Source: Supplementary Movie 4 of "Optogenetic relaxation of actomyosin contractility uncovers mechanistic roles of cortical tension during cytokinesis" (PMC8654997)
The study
The authors built OptoMYPT, a light-controlled tool. Blue light makes a membrane anchor (Stargazin-mEGFP-iLID) bind SspB-mScarlet-I-MYPT169, a fragment of the myosin phosphatase subunit MYPT1 that binds the phosphatase PP1c. It is designed to bring the cell's own PP1c to the plasma membrane, to act on myosin light chains there. They test it in cultured cells and Xenopus embryos.

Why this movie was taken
It tests illumination of whole cells rather than a small region. MDCK (dog kidney epithelial) cells carry a doxycycline-inducible SspB-mScarlet-I-MYPT169. Left panel: no doxycycline, MYPT169 not induced (control). Right panel: with doxycycline, MYPT169 induced. Both panels show only the membrane anchor Stargazin-mEGFP-iLID, in grey; the MYPT169 fusion itself is not shown. Blue light comes from above the dish; a "Blue light" label is absent in the first frame and present in the last. The clock runs from 00:00 to 01:00 (60 min) over 31 frames, about 2 min apart. Scale bar 20 µm.

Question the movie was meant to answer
Does blue light over the whole cell change the shape or edges of cells with MYPT169, compared with cells without it, and if so where?

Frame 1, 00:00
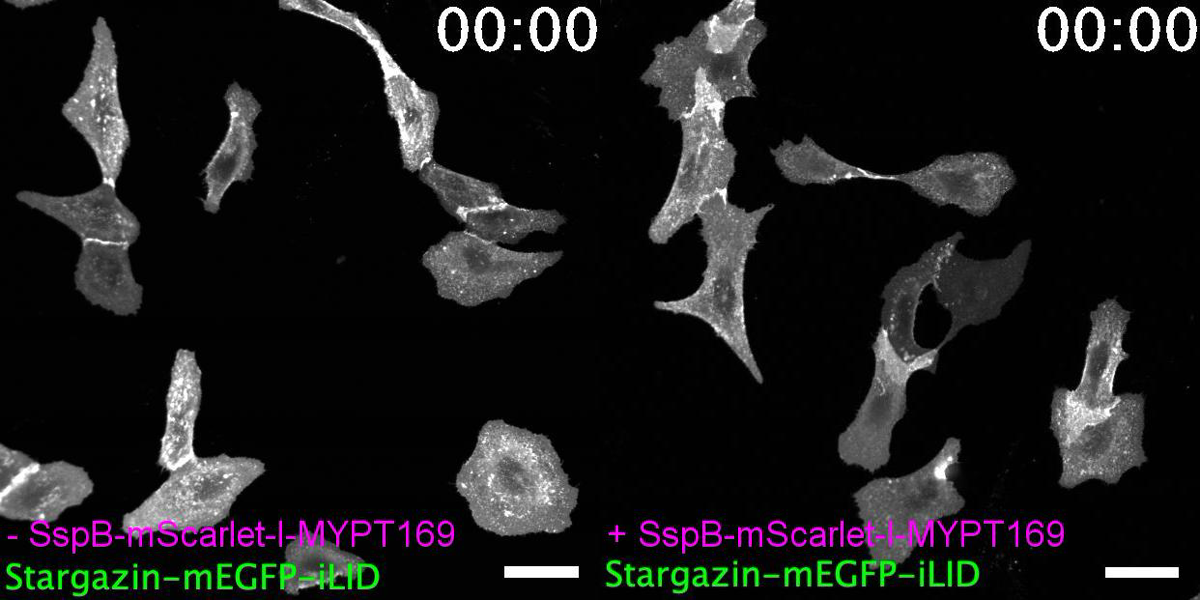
These MDCK cells, sparse enough to have free edges, hold their shape through a balance. Actin polymerization pushes the membrane outward, while myosin II, active when its light chains are phosphorylated, pulls the cortex and stress fibres inward against adhesions to the substrate. Myosin phosphatase opposes that pull: its MYPT1 subunit targets the catalytic subunit PP1c to myosin, where it removes the phosphate. Blue light should make the Stargazin-mEGFP-iLID anchor capture SspB-MYPT169, bringing PP1c to the membrane of the induced cells. If local contractility then falls, protrusion could win at free edges; control cells have the anchor but no induced MYPT169 to recruit.

Before the blue-light period, both populations are spread and polarized, as singles, pairs and short chains, with elongated or fan-shaped bodies, concave sides and small ruffled or spiky edges. Two induced cells remain joined by a thin strand, perhaps a late division bridge or a stretched contact. The anchor covers the cell surface and is brightest at cell–cell contacts, probably because two membranes are apposed or overlap there; its puncta are probably vesicles. Expression varies between cells. The anchor reports membrane and outline, not myosin activity or MYPT169 binding, and shapes already vary widely, so each cell is best compared with itself over time.

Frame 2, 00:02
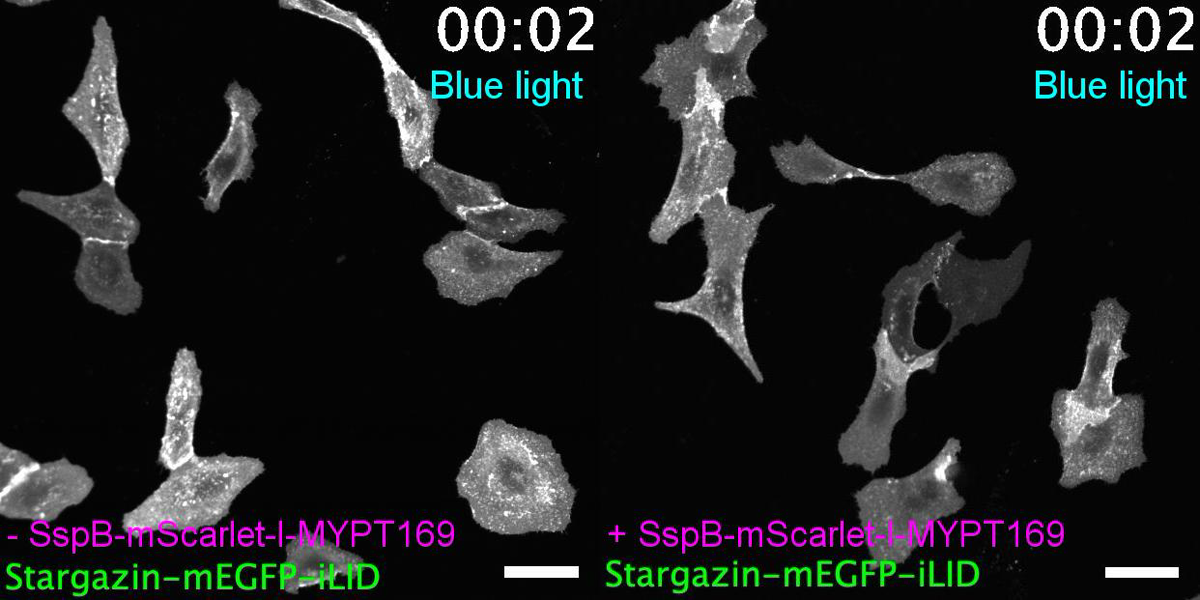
Blue light has now come on, and neither population has visibly changed shape. Control and induced cells keep their concave sides, ruffled edges and bright contacts. The thin strand between the two induced cells persists, as does the cell-free gap enclosed by their neighbours; the tiny edge differences are no more than ordinary membrane ruffling.

In other work iLID binds SspB within seconds of illumination, so MYPT169 is probably already gathering at the membrane of the induced cells, though the anchor signal cannot show this. A shape change needs slower steps: PP1c must outpace the kinases that keep light chains phosphorylated, myosin filaments and the tension they hold must decline, and actin must then push the edge outward against old adhesions. The lack of immediate collapse or spreading fits that delay, but equally fits no effect yet. It also argues against blue light causing an abrupt shock in either population.

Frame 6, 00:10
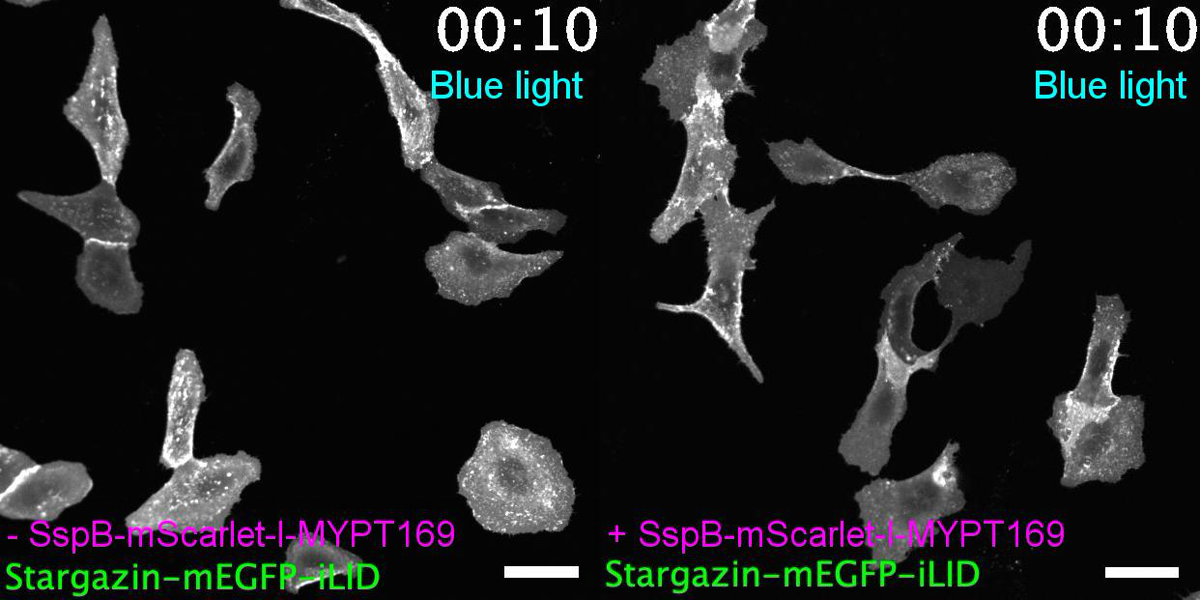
The first hint of a local response is in some MYPT169-induced cells, which begin to push out small ruffles and spikes along sides that had been fairly smooth. It is clearest in the long-armed cell: from about 00:04 its flank below the upper corner roughens, and by 00:10 a small jagged protrusion stands out there. Its narrow arms and concave lower sides remain. At the top of the same chain, however, a broad induced cell draws its lower right corner in to a spiky stub, so retraction still works there. The neighbouring pair keeps its thin strand and the cell-free gap stays open, slightly wider than before, so there is no whole-cell spreading.

A plausible cause of the ruffles is that PP1c recruited to the membrane lowers cortical myosin tension, letting actin push out first where the edge is least restrained. Spontaneous ruffling is still possible, because the changes are small and few. Control cells keep nearly the same outlines, with only minor edge remodelling. Bright puncta become more prominent in some cells of both populations, so they probably reflect membrane trafficking or light exposure rather than MYPT169.

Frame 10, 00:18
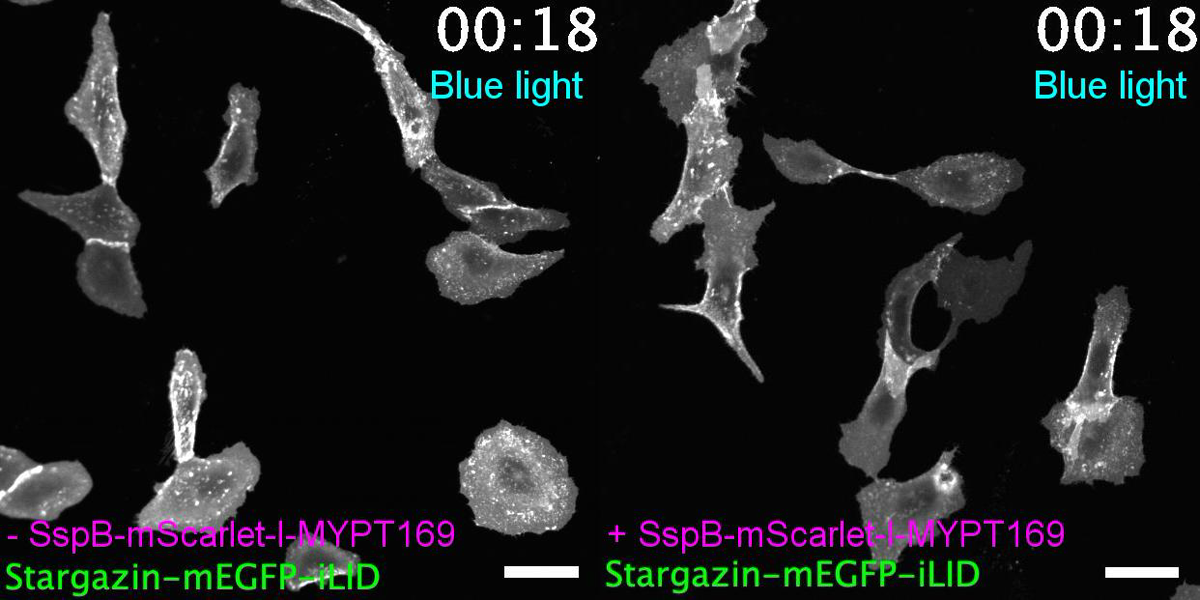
A control cell retracts clearly in this interval, so blue light without induced MYPT169 leaves cells able to pull in their edges. The upright, bright cell narrows at its base beside its broad neighbour, and from about 00:14 fine threads trail from the withdrawing side. These are probably retraction fibres, membrane still held by old adhesions while actomyosin draws in the cell body. The neighbour pushes out its free upper corner, so control cells also protrude spontaneously.

The MYPT169-induced cells both advance and withdraw. The long-armed cell now carries pointed lamellae on both flanks, widening it there from about 11.5 µm at the start to 15 µm, while its left arm thins to a thread. In the upright pair the lower cell pushes a lobe out to its left and its partner's tip has advanced about 4 µm; the right-hand cell of the strand-linked pair begins to extend its outer edge. Yet the broad cell at the top of the chain keeps drawing in its right margin, trailing a thread, and the lowest cell of the gap group pulls its upper tip down to a few spikes. The strand holds and the cell-free gap is about a sixth wider than at the start. Protrusion is strengthening at several induced edges, but contraction still works in these cells and the ground they cover has hardly changed, so no net spreading separates them from controls yet.

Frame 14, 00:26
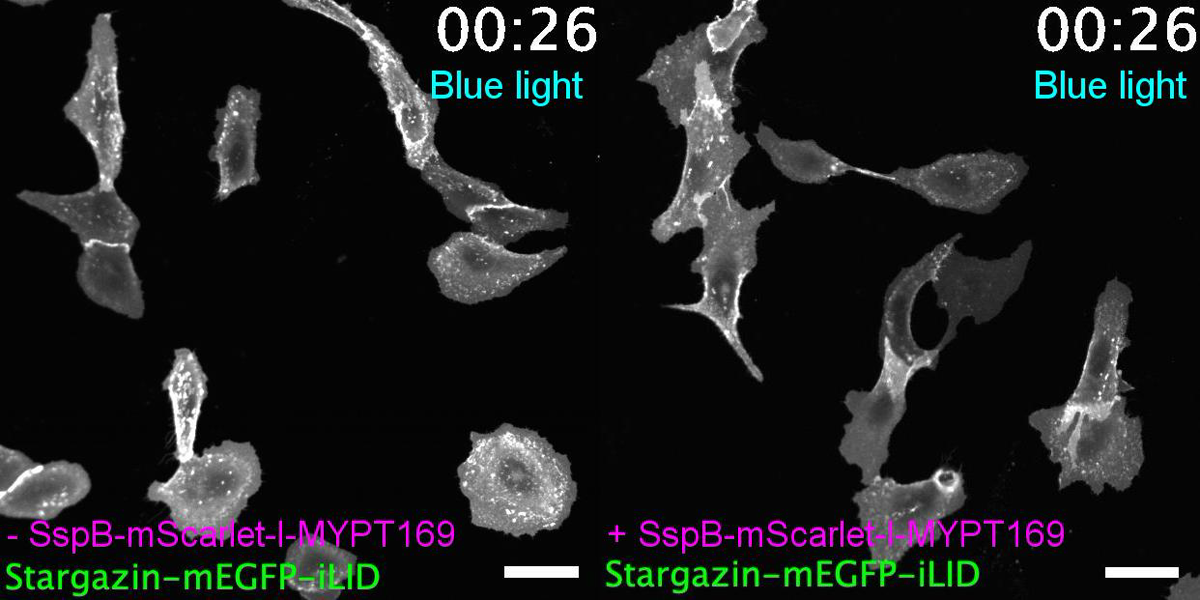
The MYPT169-induced cells now begin to extend thin, jagged sheets from several free edges. In the upright pair, the broad lower cell fans out about 4 µm farther toward its left, and its partner's lower flank widens into small points. The bright cell above the long-armed cell gains a lamella along its right side from about 00:22, and the middle cell of the group around the gap, having touched the lowest cell, starts a new lobe on its left. This is what actin-driven protrusion would look like if recruited PP1c were lowering the cortical tension that held concave sides in.

Other induced edges do the opposite. The lowest cell of the gap group withdraws its upper tip about 5 µm since 00:18, leaving fine fibres, and the broad cell at the top of the chain pulls its right margin into a smooth, bright-edged arc with a few threads behind it. Actomyosin therefore probably still draws in edges of cells with MYPT169, as it does in controls, where the broad cell beside the upright one withdraws its lower-left margin to a short tail while its opposite corner stays spread. Most other control outlines barely change. The emerging difference is that more induced edges are advancing, not that induced cells have stopped retracting, and any relaxation is partial.

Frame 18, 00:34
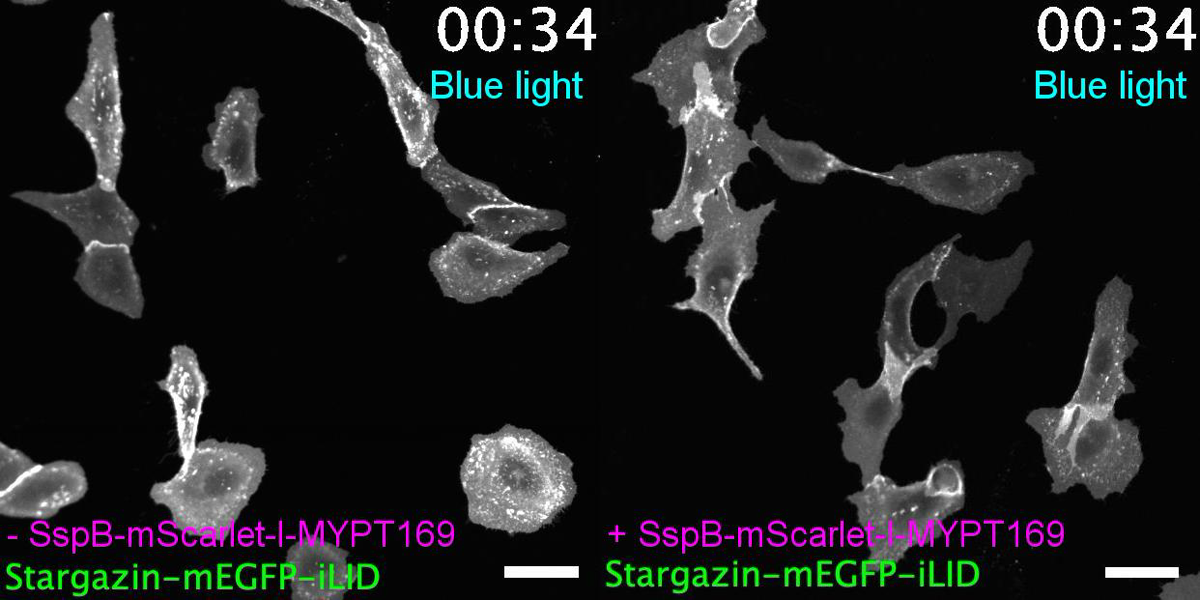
The MYPT169-induced cells keep pushing out free edges, and protrusion now reaches sides that had been held concave. The bright cell above the long-armed cell broadens its right-hand lamella until it touches the left cell of the strand-linked pair, which also advances its tip toward it. In the long-armed cell, small ruffled lamellae creep down both flanks as the left arm, already a thread, draws in to a short spike; the side between the arms stays concave. Probably that arc is still tensioned between old adhesions, so actin advances first where recruited PP1c has left less resistance. The strand persists, and the cell-free gap, widest near 00:16, has begun to narrow. In the lowest cell of the gap group, a bright ring enlarges from roughly 7 to 10 µm across, and a thin lamella appears beyond it where the tip had withdrawn. It may be a circular ruffle, a large vacuole or membrane wrapped around something; since a bright crescent marked this spot before the light came on, MYPT169 recruitment probably did not start it.

Control cells also protrude: the small isolated cell bulges on its left side, and the broad cell advances its right margin while its lower-left margin goes on shrinking. The round control cell starts to draw in its lower right edge. Protrusion alone is therefore not diagnostic; the induced cells differ in how many edges advance.

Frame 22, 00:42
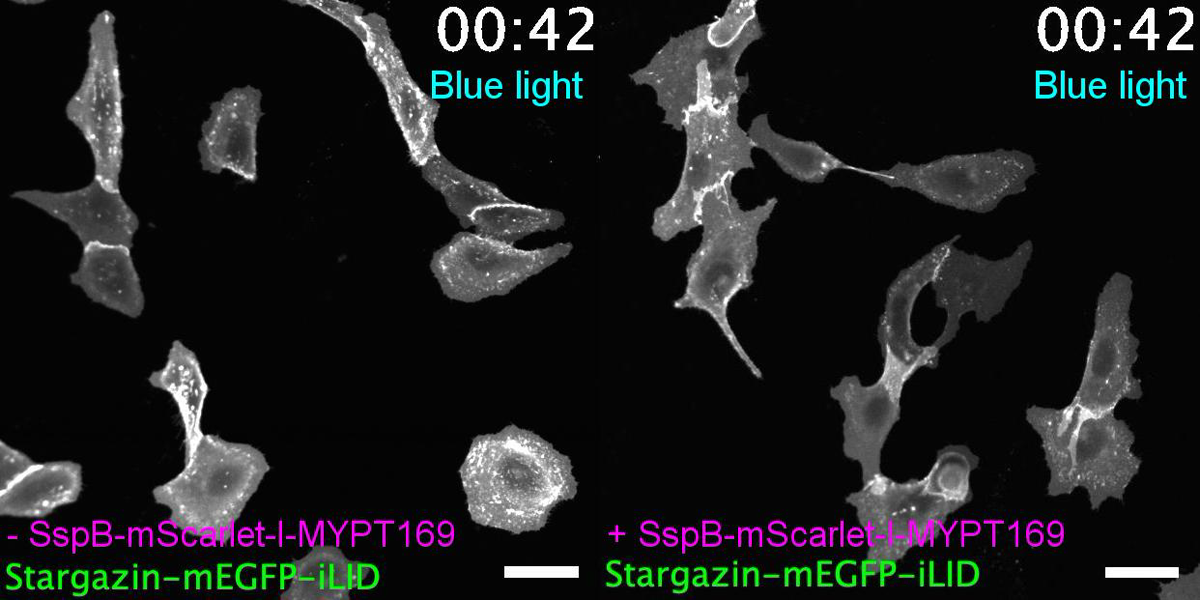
The MYPT169-induced cells keep advancing their free edges, but in small steps. In the upright pair, the upper cell widens along its lower right flank, while the lower cell's margin becomes more jagged, with points spreading outward. The lowest cell of the gap group pushes a thin lamella beyond its bright ring, regaining ground its tip had lost; the ring's nature remains uncertain. The broad cell at the top of the chain likewise sends a new lamella out from the margin it had drawn in. The long-armed cell has filled in the flanks around its nucleus, and its left arm is reduced to a stub, leaving one long tail. The strand, now thinner, still joins its pair. Together the induced cells cover about 10% more ground than at the start, against about 2% for the visible parts of the controls. Reduced membrane-associated contractility probably favours this protrusion, though retraction goes on alongside it: the middle cell of the gap group narrows toward its lower end as its left lobe grows.

Control cells show the same pairing of retraction with protrusion. The small isolated cell draws in its lower end as its left side advances, and the bright upright cell narrows at its stalk, leaving fine fibres, while extending a small side lobe. The round control cell goes on losing its lower right margin. This fits actomyosin still pulling in trailing regions. The contrast therefore lies in net advance, which is larger in the induced cells, rather than in an absence of retraction.

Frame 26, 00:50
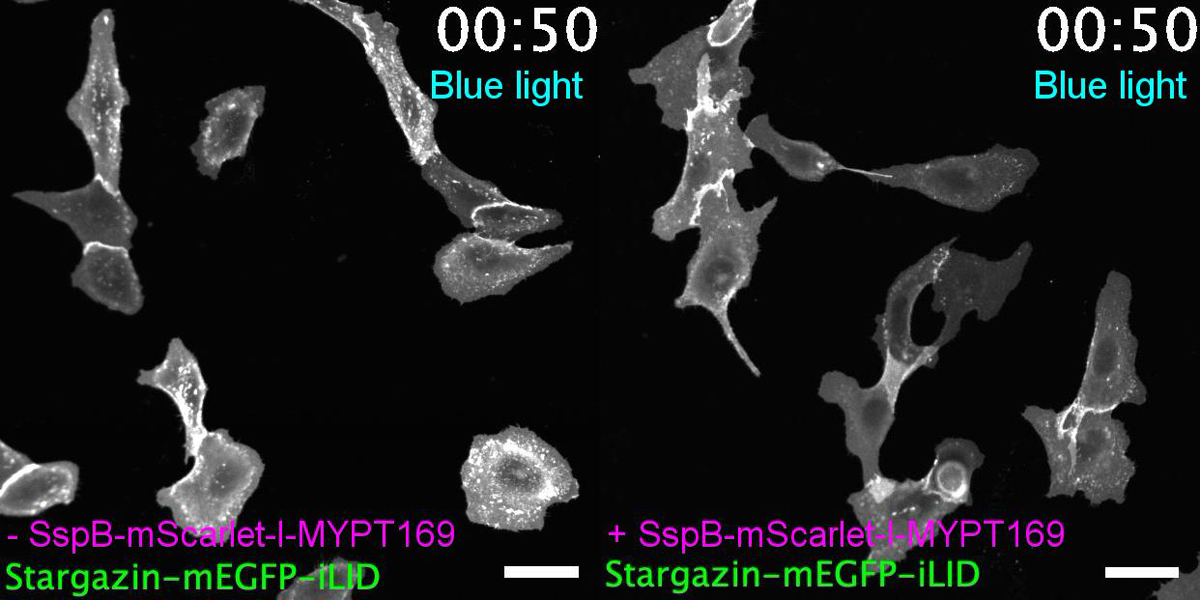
The control cells give clear signs of working contractility. The small isolated cell bows its lower edge inward by 00:44 and then pulls its lower-right corner free, leaving fine retraction fibres, while its lower-left lobe and upper end extend. Actomyosin is probably drawing in the rear as old adhesions let go. The round cell has carved a notch into its lower right margin and now points out beside it. The bright upright cell keeps its taut stalk, but its base partly separates from the broad neighbour, opening a notch between them.

The MYPT169-induced cells go on gaining ground while also letting some edges go. The middle cell of the gap group pushes its left lobe about 3 µm farther out over a thinning lower end, and the lowest cell widens its thin lamella beyond the ring. In the upright pair, the lower cell advances its left corner but loses some of its lower points, and the broad cell at the top of the chain trails fine fibres from its upper right margin. Where lamellae meet, contacts grow: the junction between the bright and long-armed cells is now a long, bright zigzag, and the bright cell's meeting point with the strand-linked pair has become a short bright band. The strand and the single long tail persist, and the gap keeps narrowing. This fits lowered cortical tension favouring protrusion without abolishing retraction, though spontaneous lamellar movement could explain the individual edges.

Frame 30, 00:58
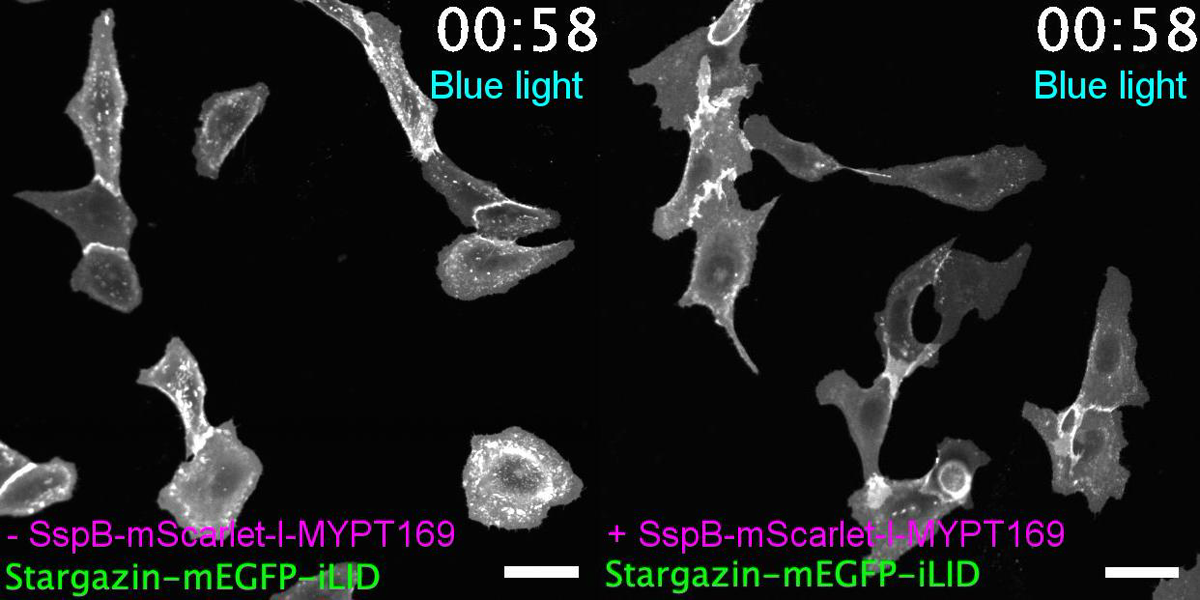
The control cells still pull their edges in, so blue light without induced MYPT169 has not stopped contraction by the end of the hour. The small isolated cell keeps narrowing: its ragged lower end draws in and its right side becomes straight and bright-edged, as expected if actomyosin tenses the membrane between remaining adhesions. Its larger neighbours also protrude. The broad cell raises a small pointed lamella beside the upright cell's stalk, and the notch between them shrinks to a pinhole, so that separation was not a lasting detachment.

The MYPT169-induced cells make further small advances: the right-hand cell of the strand-linked pair extends its outer tip by about 2–3 µm, and the lowest cell of the gap group widens its lamella. The cell-free gap, about 150 µm² at its widest near 00:16, has shrunk to about 90 µm² as its neighbours creep inward. In the upright pair a new patch of doubled anchor signal spreads below the bright loop at the contact from about 00:56, probably one cell sliding a lamella over or under the other; the loop encloses a single cell layer rather than bare substrate. The middle cell of the gap group meanwhile thins further toward its lower end, and the lower upright cell gives up some of its side margins. Gains and losses now nearly cancel, so net spreading has levelled off. Membrane-recruited PP1c probably shifts the balance toward protrusion at free edges, but the effect is modest, and these few cells cannot exclude ordinary variation.

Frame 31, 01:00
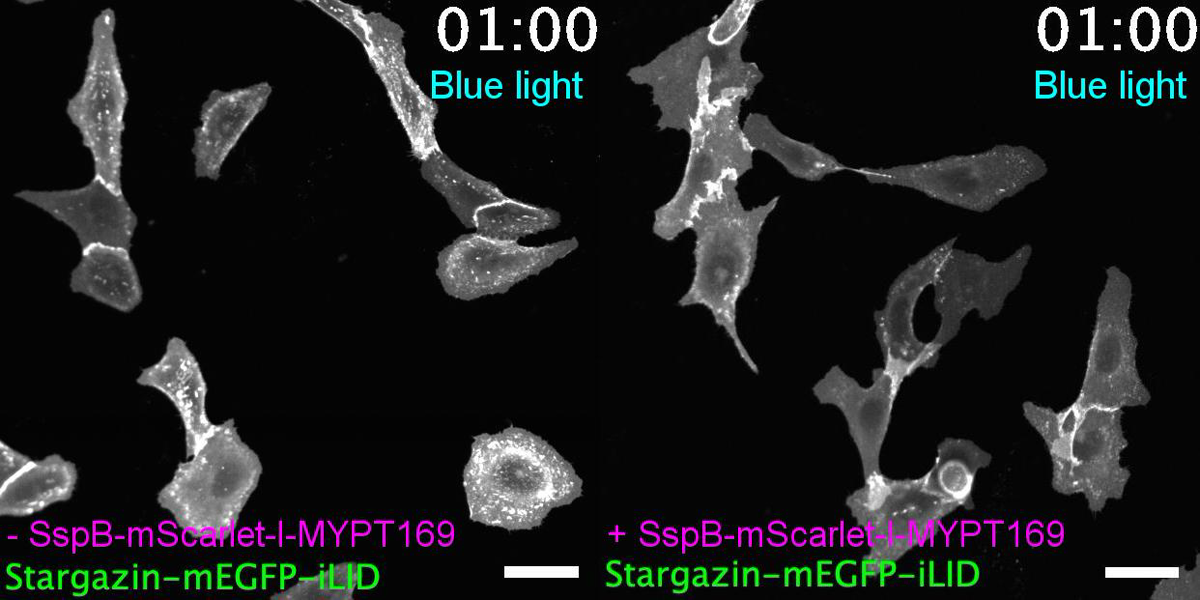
Neither population changes its overall shape in these last two minutes, so the response stays gradual and local to the edges, with no late collapse or sudden release. Among the MYPT169-induced cells, the middle cell of the gap group turns its rounded left lobe more angular and pushes out a small bump near its neck, as expected of actin-driven ruffling. In the upright pair the overlapping patch at the contact spreads a little farther. The strand, the single long tail and a smaller cell-free gap persist, so adhesions and some tension still hold parts of the older shapes. Control outlines barely move.

Over the hour, cells of both populations protruded and retracted, but the induced cells came out ahead: they cover about 11% more ground than at the start, against about 2% for the visible parts of the controls. The groups overlap, since the upright pair and strand-linked pair gained about a fifth while the long-armed cell gained nothing, and controls ranged from a round cell that shrank to an upright pair that spread. This fits recruited PP1c lowering membrane-associated myosin activity and tipping the balance toward protrusion. It remains an inference: the anchor shows neither recruitment nor light-chain phosphorylation, and the cells are few and started with different shapes. Edge displacement measured across many cells would test it.

